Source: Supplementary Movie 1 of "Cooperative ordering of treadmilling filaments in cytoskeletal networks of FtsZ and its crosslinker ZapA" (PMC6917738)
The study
The authors rebuild part of the bacterial division machinery without cells. Purified FtsZ (a tubulin homolog that forms filaments), FtsA (its membrane anchor) and ZapA (an FtsZ-binding protein) are placed on a flat supported lipid bilayer with ATP and GTP and filmed by TIRF microscopy, which shows fluorescence at the membrane surface. They test what ZapA does to FtsZ filaments.

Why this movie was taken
It is the basic side-by-side comparison. Left: FtsZ with FtsA alone. Right: the same with 6 µM ZapA. FtsZ is 1.5 µM and FtsA 0.5 µM in both. Only FtsZ is fluorescent (30% of it dye-labelled, Cy5 according to the matching figure) and is shown in cyan; FtsA and ZapA are not visible. The paper says movies were normalised to constant overall intensity, so overall brightness does not report the amount of protein. The printed clock runs from 0.00 to 15.00 min. Scale bar 10 µm.

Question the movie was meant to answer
Does ZapA affect the pattern that FtsZ forms on the membrane over time, and if so, how?

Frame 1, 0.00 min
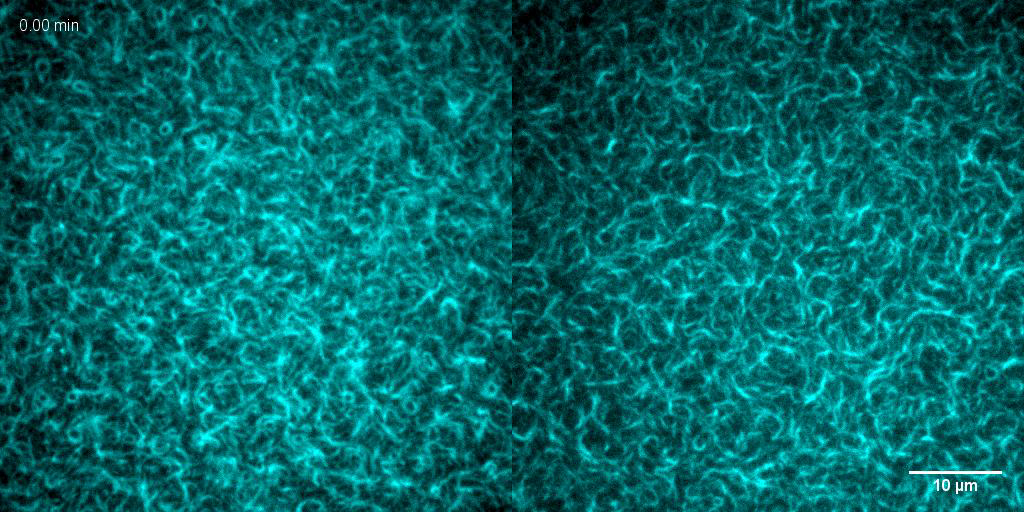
FtsZ has already assembled on both membranes, so at clock zero the polymer network is formed but still poorly ordered. FtsZ binds GTP and polymerises head to tail into polar filaments; FtsA, which binds ATP and inserts an amphipathic helix into the bilayer, holds them at the surface. In other work, GTP hydrolysis makes these filaments treadmill, adding subunits at one end and losing them at the other, and in cells this motion helps distribute the wall-building enzymes around the division site. A single frame cannot show that turnover.

With FtsA alone, FtsZ forms a dense tangle of short, curved strands, some closed into rings about a micrometre across, consistent with the filaments' intrinsic curvature and chirality. Each visible strand is probably a bundle, since single filaments are too thin to resolve. With ZapA, FtsZ is already in somewhat more distinct, longer arcs separated by darker gaps, though tight curls persist and no shared direction is evident. ZapA is known as a tetramer able to bridge filaments, so early crosslinking is a plausible cause, but one frame cannot exclude variation between samples. The experiment now asks whether such bridging straightens and aligns the network over time, and whether FtsZ can keep reorganising while crosslinked.

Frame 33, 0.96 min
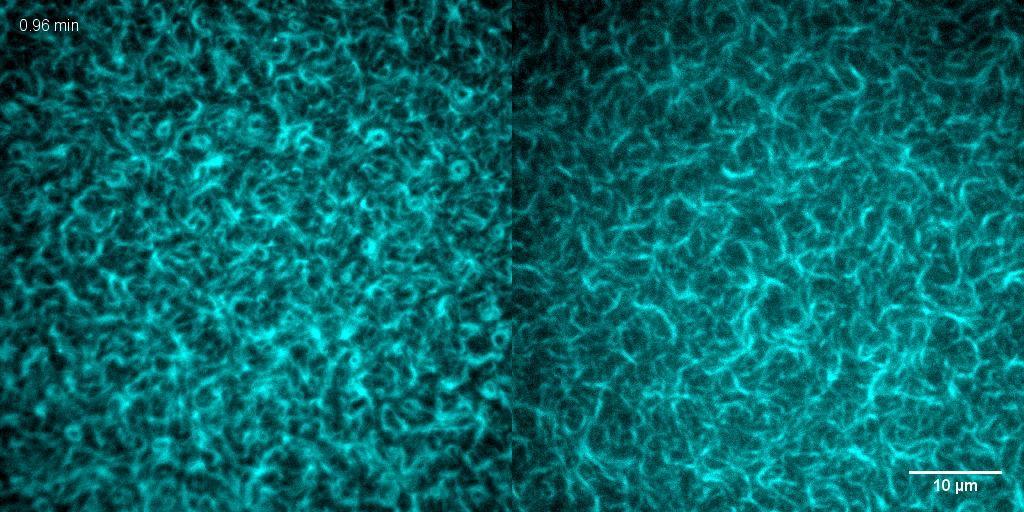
FtsZ keeps remodelling on both membranes, and at this stage the two networks lose their starting patterns about equally fast. With FtsA alone, most short strands are replaced or rearranged within tens of seconds, but several micrometre-scale rings become distinct by about half a minute and hold their places to the end of the interval. This fits treadmilling filaments following their own curvature into closed circuits, where a ring can persist while its subunits turn over, though subunit exchange is not visible here.

With ZapA, some long, gently curved bundles stay recognisable in place for half a minute or more, including one arc near the top present since clock zero, while finer strands around them change. ZapA bridges probably hold neighbouring filaments together so that a few bundles outlast their members, but most of the network is not yet longer-lived than with FtsA alone. The bundles still cross in all directions, so crosslinking has not produced clear alignment. Haze and gap contrast fluctuate between frames, probably with focus, so they do not show net assembly or loss.

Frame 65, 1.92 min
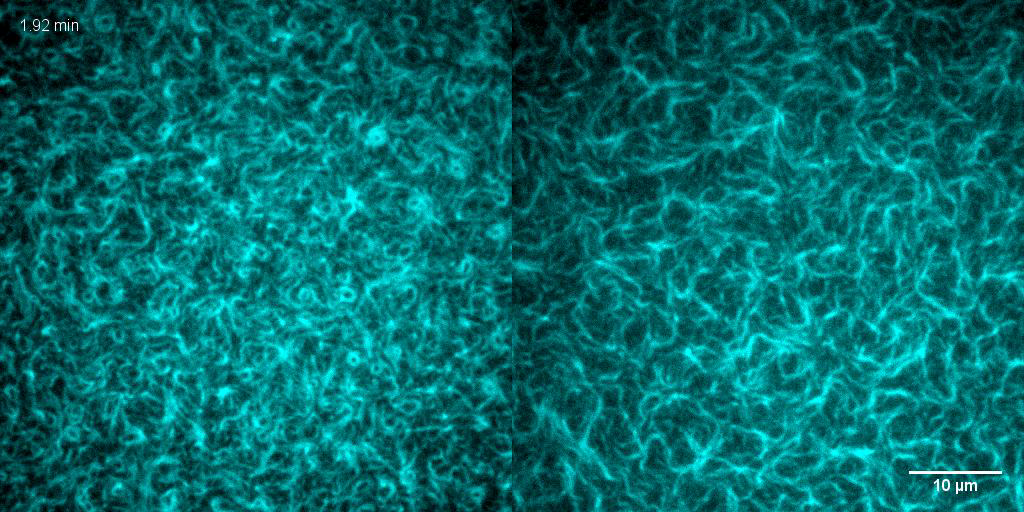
With ZapA, FtsZ bundles are joining into a longer, more connected network. In the upper part of the field, short pieces line up by about 1.3 min into a bundle more than 10 µm long. It keeps its course while shifting slightly, and by 1.92 min it meets other bundles at a bright junction. ZapA bridges probably capture filaments that meet at shallow angles and zip them together, while treadmilling keeps supplying new encounters. Bundles still run in many directions, so the order is local. The coarsening holds across the sharper frames from 1.11 min on, so focus alone does not explain it.

With FtsA alone, FtsZ stays a fine, dense tangle without comparable long bundles. Its rings come and go: one at the upper right loses its clear outline, two neighbours form near the centre after about 1.6 min, and a small one below them lasts throughout. Without a crosslinker, FtsZ curvature probably still closes strands locally, and no strands gather into cables of that length here.

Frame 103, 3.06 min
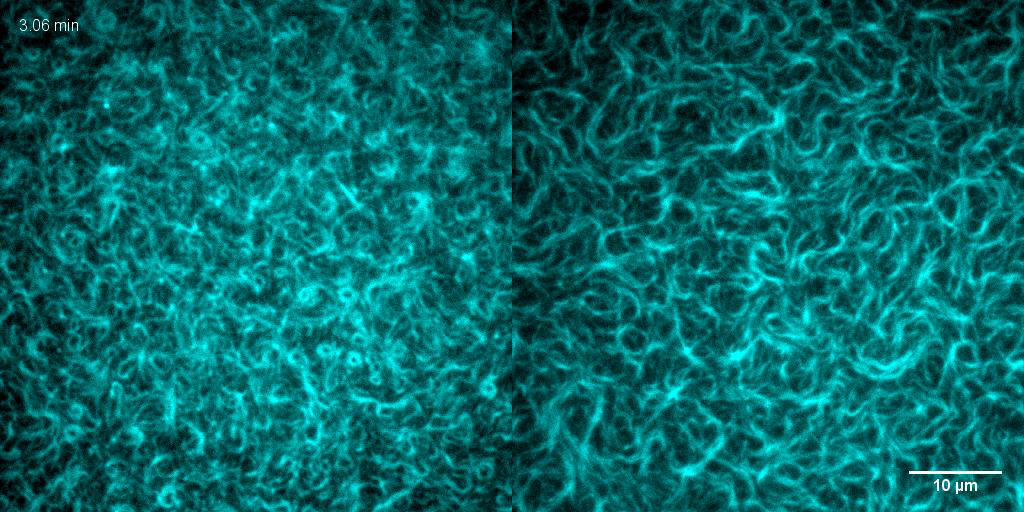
With ZapA, FtsZ bundles are gathering into a curved, meshed network. In the lower right, several strands come to lie side by side in a broad arc, recognisable by about 2.9 min and resolved as roughly parallel strands at 3.06 min. ZapA bridging probably favours such lateral alignment while leaving the bundles flexible enough to bend. The bright junction in the upper field lasts throughout, but the long bundle leading into it becomes more bent and less continuous, so crosslinked FtsZ can still reorganise. The apparent thickening at 2.5–2.9 min is largely defocus; the sharper last frame shows finer strands.

With FtsA alone, FtsZ remains a fine tangle with rings of unequal lifetime. One ring near the centre is clear from about 2.3 to 2.7 min and then fades, while the neighbouring pair persists and a new ring joins the small one below. The upper-right ring has an open centre again by about 2.2 min, so it had probably filled in or blurred rather than come apart.

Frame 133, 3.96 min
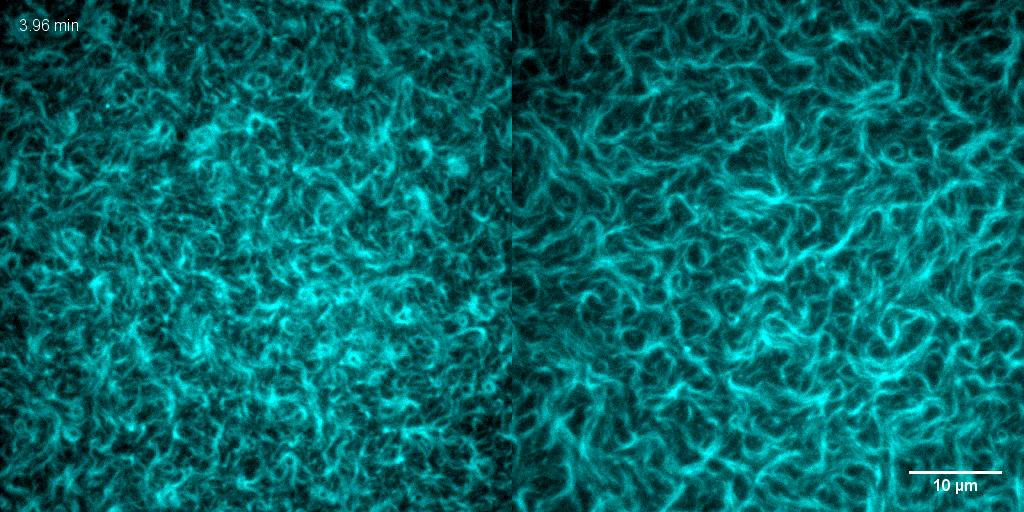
With ZapA, FtsZ has joined shorter pieces into another long bundle. By about 3.4 min they form a gently winding path across the right-central field, roughly 20 µm long and still recognisable at 3.96 min. ZapA probably stabilises it by bridging overlapping filaments, so the path outlasts its individual strands. The lower-right arc and the upper junction also persist, but the bundle that fed the junction has shortened to a stub, while a second bright node gathers strands about 8 µm below it. Crosslinking therefore makes the network more durable without freezing it, and it still lacks a shared direction.

With FtsA alone, FtsZ ring turnover continues. The upper central pair loses its clear outlines by the end. One of the lower pair fills into a dense patch at about 3.6–3.7 min and shows an open centre again at 3.8 min, its partner lasts throughout, and another ring appears nearby at about 3.8 min. A strand about 8 µm long stays in place for most of the interval before thinning, so FtsZ can form an occasional longer bundle without ZapA, probably through weak lateral contacts or crowding.

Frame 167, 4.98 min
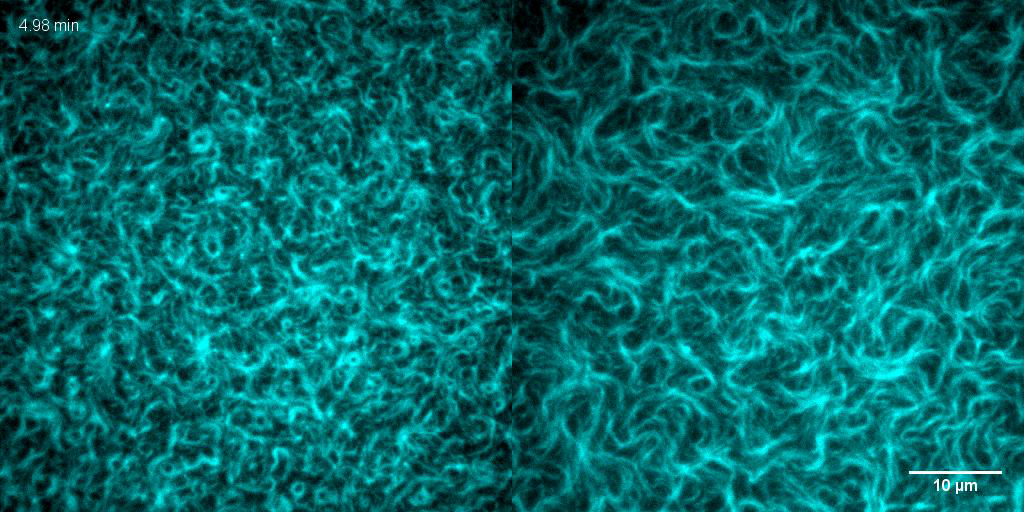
With ZapA, FtsZ dismantles one of its longest bundles: the winding path across the right-central field loses continuity, leaving a short thick piece by 4.98 min. The upper junction also comes apart. Its stub gives way to finer strands fanning into a swirl, and the bright node itself dims by about 4.8 min, while the second node about 8 µm below it and the lower-right arc remain. ZapA bridges are therefore probably reversible, letting turning-over filaments leave one bundle and join others. The network keeps its mesh of longer, gently curved bundles even as individual cables and nodes are lost.

With FtsA alone, FtsZ keeps closing some strands into rings while others open, so the number of rings stays about the same. A diffuse bright patch in the upper field opens into a ring by about 4.2 min. Others become clear near the centre from about 4.5 to 4.8 min and hold to 4.98 min, while the long-lived lower ring persists throughout. Curved treadmilling filaments probably follow one another along these closed tracks, so a ring can outlast the strands around it.

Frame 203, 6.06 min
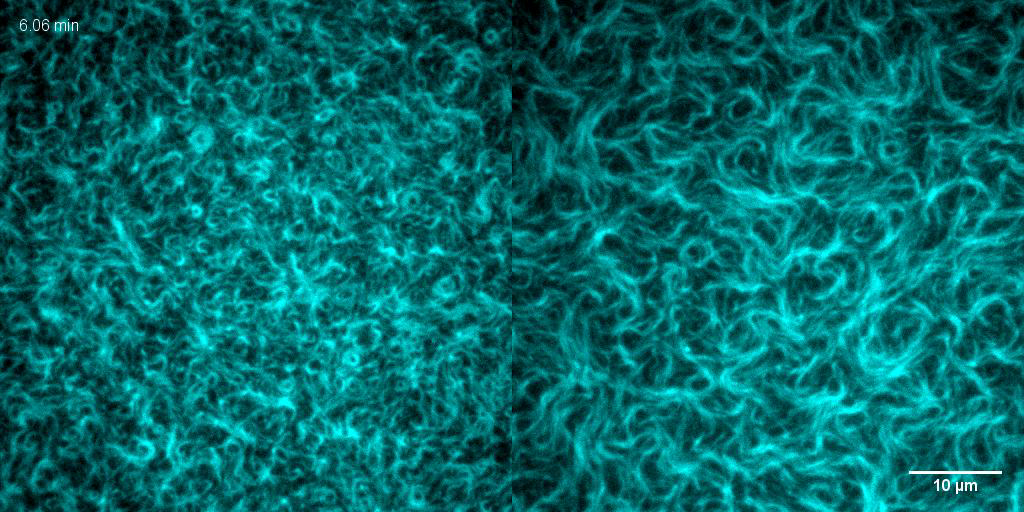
With ZapA, FtsZ is curling some of its bundles into wide loops. The lower-right arc becomes more steeply curved and by 6.06 min joins strands along its side, nearly closing a loop about 7.5 µm across. A smaller closed loop, about 3 µm wide, becomes clear left of centre from about 5.7 min. Crosslinked bundles probably still bend with the filaments' curvature, but bridging may make them resist tight turns, since these loops are wider than most of the rings formed with FtsA alone. The lower of the two upper nodes persists as a bright bundle, while the swirl above it, where the first junction stood, reorganises into an open loop.

With FtsA alone, FtsZ loses several of the central rings, while the upper ring and the small lower one persist. A diffuse central patch sharpens by about 5.5 min into a star of strands radiating from one spot and stays to the end. Filaments may be pinned there by an aggregate or membrane defect, without any crosslinker.

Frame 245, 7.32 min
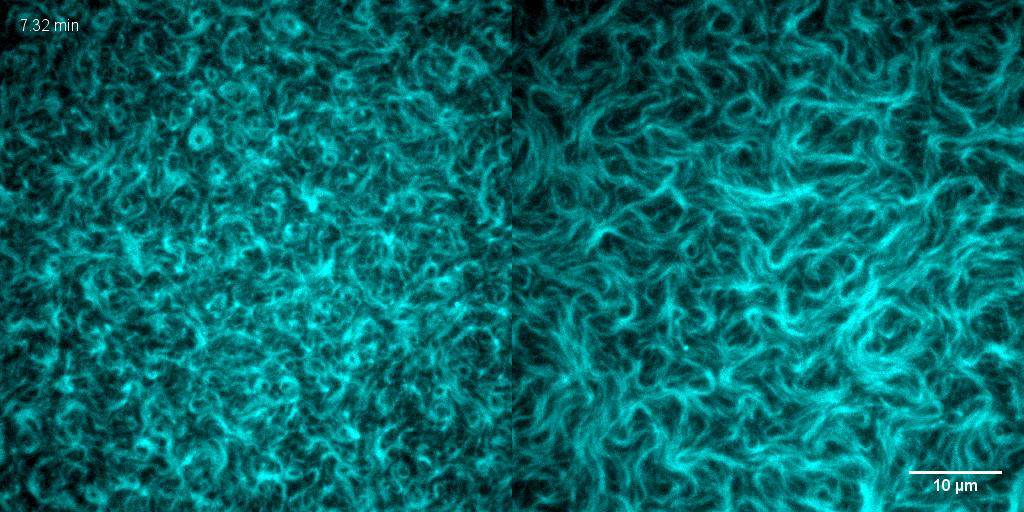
With ZapA, FtsZ is packing strands side by side over wider areas, so neighbouring bundles increasingly share a local direction. The bundle at the remaining upper node broadens into a sheaf of nearly parallel strands about 10 µm long. The lower-right loop persists, and strands sweep past its upper side in a broad, roughly aligned band. ZapA bridging probably favours these parallel contacts, and treadmilling may help: in other work, misaligned FtsZ filaments stop growing against their neighbours and dissolve, which orders a network without any crosslinker (PMC11473364). The small closed loop left of centre stays recognisable until about 6.9 min, then loses its outline as nearby strands rearrange. Elsewhere bundles still cross and bend, and strands a few micrometres apart share no direction.

With FtsA alone, FtsZ keeps its upper and small lower rings, and the upper one becomes more prominent. The central star holds until about 6.9 min, then gathers into a wedge-shaped bundle about 3 µm from its first centre. A second star forms to its upper right by about 6.7 min, and a dense wedge forms above the centre by about 7.1 min. Such shifting sites speak against one fixed pinning point; transient convergence of treadmilling filaments could also make them.

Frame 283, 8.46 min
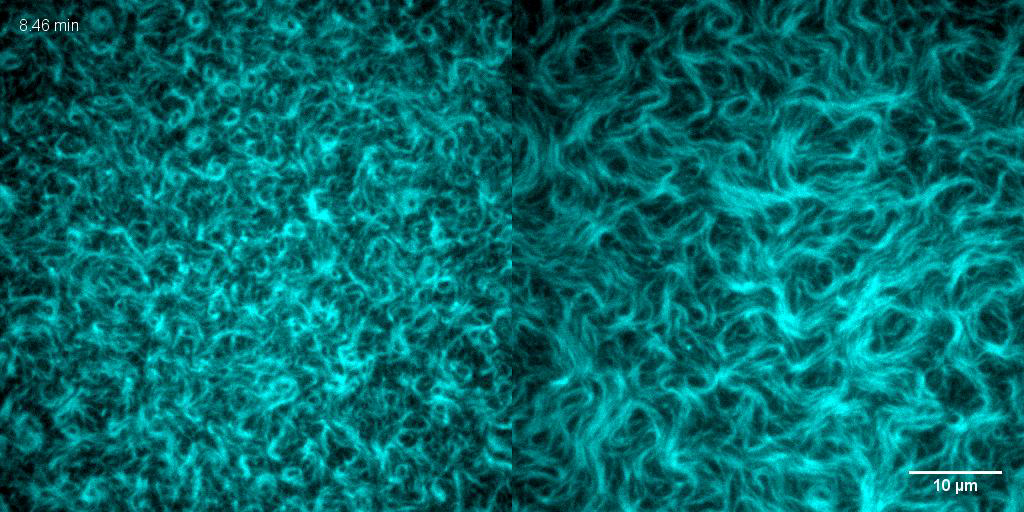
With ZapA, FtsZ is organising into neighbouring loops joined by aligned bands. The lower-right loop persists around a clear open centre, a second loop about 5 µm wide becomes distinct beside it by about 8.1 min, and an open loop to its upper left is clear by about 8.3 min. Strands sweep between them, suggesting that ZapA-bridged bundles bend together and share filaments. Near the upper node, the sheaf spreads at one end while a brush of strands strengthens above it from about 7.7 min, so alignment is still being redistributed.

With FtsA alone, FtsZ remains a fine tangle. The small lower ring, in place since about half a minute, keeps its outline to about 8.0 min, is hard to follow among denser strands at about 8.1 min, and shows a ring again on the same spot by the end. Another ring near the centre holds from about 7.5 min, and the upper ring persists but is less prominent. The dense wedge above the centre lasts throughout. The central wedge thins by about 7.8 min, a star stands on the same spot at about 8.1 min, and it then weakens. That return fits local pinning as well as chance convergence.

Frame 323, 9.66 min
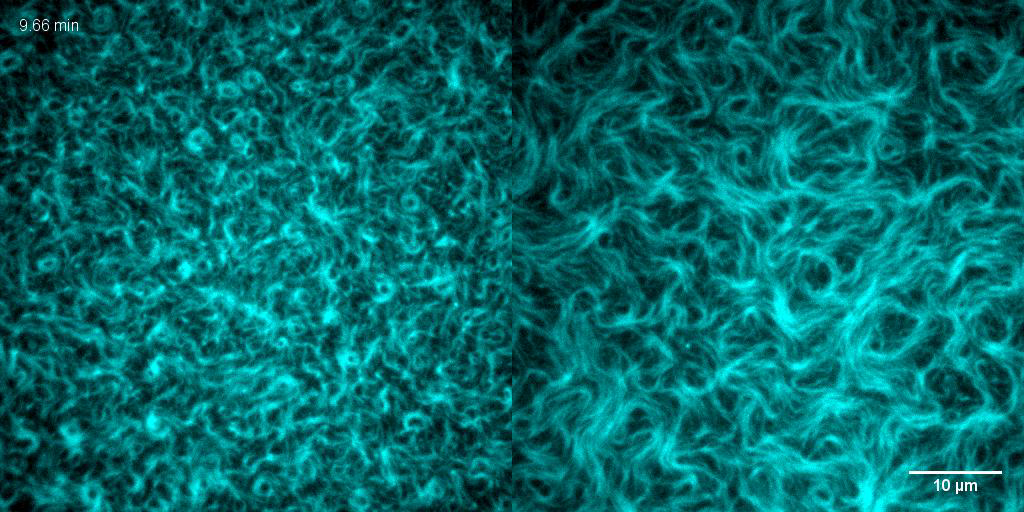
With ZapA, FtsZ now largely keeps its mesh architecture while redistributing strands within it. The lower-right loop and the brush above the upper node hold for the whole interval, and the loop to the upper left closes into a clear ring about 4 µm wide by roughly 9.3 min. The dense sheaf at the node loosens into finer strands that continue as a longer band. ZapA bridges probably release and re-form often enough for filaments to move between bundles, while the surrounding lattice preserves the overall pattern.

With FtsA alone, FtsZ still turns its pattern over much faster, losing more than half of its resemblance to the 8.46 min pattern when the ZapA network loses about a fifth, yet some rings endure. The upper ring and one right of centre persist, and the small lower ring stays on its old spot. The compact wedge above the centre opens into radiating strands, so wedge and star are probably interchangeable arrangements of converging filaments. From about 9.1 min a bright patch lengthens into a bundle about 9 µm long, again showing that FtsZ can bundle locally without ZapA.

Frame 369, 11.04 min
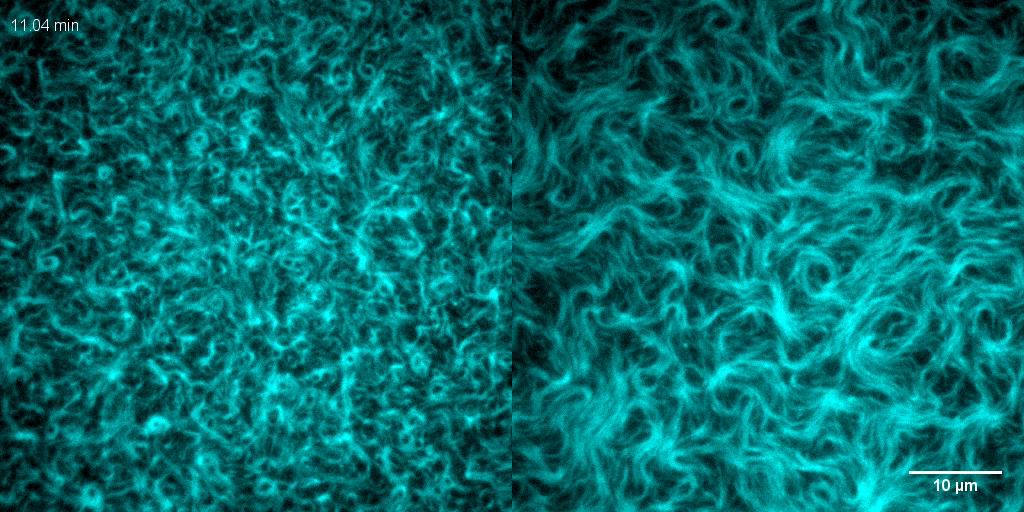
With ZapA, FtsZ mostly keeps its mesh while shifting bundles within it. The wedge-shaped bundle beside the roughly 4 µm ring persists, and so does the ring, though its opening narrows. The large lower-right loop loses its open centre as curved strands move in, becoming a nested swirl by 11.04 min, and a long bundle below the wedge comes to link it with an arch of strands. On the left, short bundles meeting at a bright knot merge into a longer winding band. ZapA bridges are probably weak enough for strands to slide or exchange, so local curvature can change without the lattice coming apart.

With FtsA alone, FtsZ replaces many of its notable structures. The 9 µm bundle and central star fade by about 10.35 min; the ring right of centre is sharp until 10.6 min, then no longer distinct at 11.04 min. The upper ring and the small lower ring keep their places, and a bundle about 7 µm long extends from the lower one from about 10.1 min, so a long-lived ring can also be where a bundle joins. A loose loop 6–7 µm wide forms by 10.6 min. Wide loops therefore do not strictly need ZapA, although most loops of that size so far are on the ZapA side.

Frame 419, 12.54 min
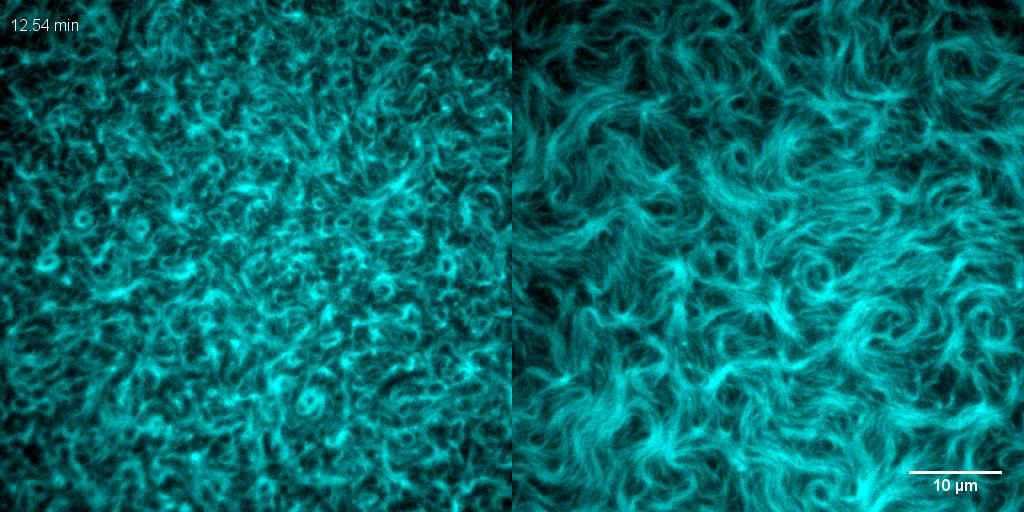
With FtsA alone, FtsZ winds several strands into a thicker ring below centre. A bright arc is present there by about 11.3 min, a swirl develops beside it by 11.55 min, and a ring about 3 µm across is clear by 12.0 min and still there at 12.54 min. Its layered wall suggests that curved filaments join an existing track, which could help a ring outlast its members. The 7 µm bundle fades by about 11.8 min, but the small lower ring it ran from is still recognisable at about 12.4 min, some twelve minutes after it first appeared. The upper ring, in contrast, loses its outline by about 12.0 min. The wide loop also breaks up, and a short diagonal bundle strengthens above it. A ring left of centre and another near the left edge persist throughout.

With ZapA, FtsZ keeps its mesh and the lower-right swirl, while the roughly 4 µm ring narrows further as strands crowd inward. The wedge beside it, the winding band on the left and the bundle running from below the wedge to the swirl all keep their courses. ZapA bridges probably preserve these positions while individual strands shift, and the order remains regional.

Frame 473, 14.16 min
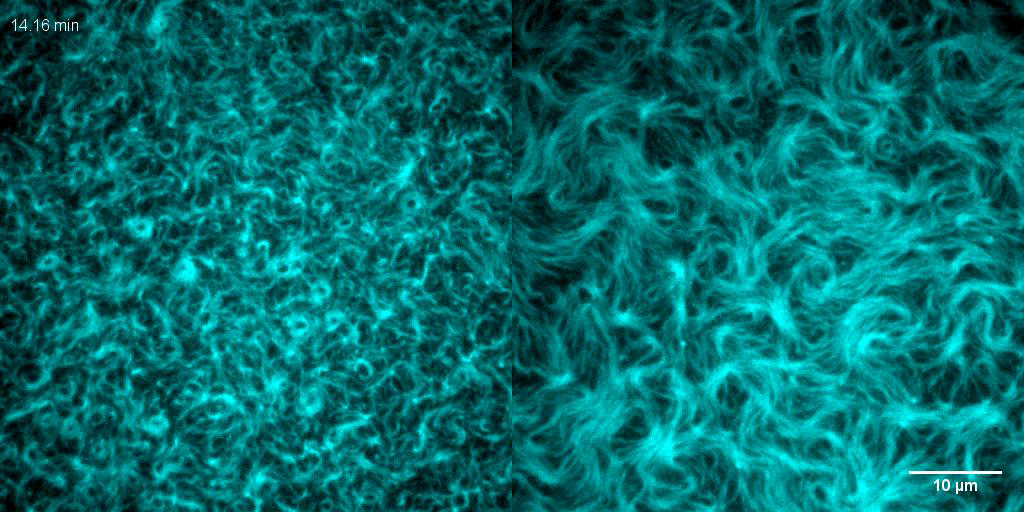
With ZapA, FtsZ holds its mesh while changing the connections within it. The wedge-shaped bundle, the roughly 4 µm ring and the bright fan at lower left all keep their places. The long bundle below the wedge keeps its arching part, but the stretch that joins it to the lower-right swirl frays after about 13.35 min and is faint by 14.16 min. The swirl packs more densely along its left side, and the loop beside it opens into a hook. A link can therefore be lost without the lattice failing, probably because ZapA bridges are many but individually short-lived.

With FtsA alone, FtsZ keeps the layered ring below centre, though its opening blurs. A compact patch beside it strengthens by 13.35 min and weakens by 14.16 min, probably another passing convergence of filaments. The ring right of centre and one near the left edge persist, while a new ring near the centre is clear from about 13.6 min. Curvature still organises FtsZ locally, but no extended mesh forms.

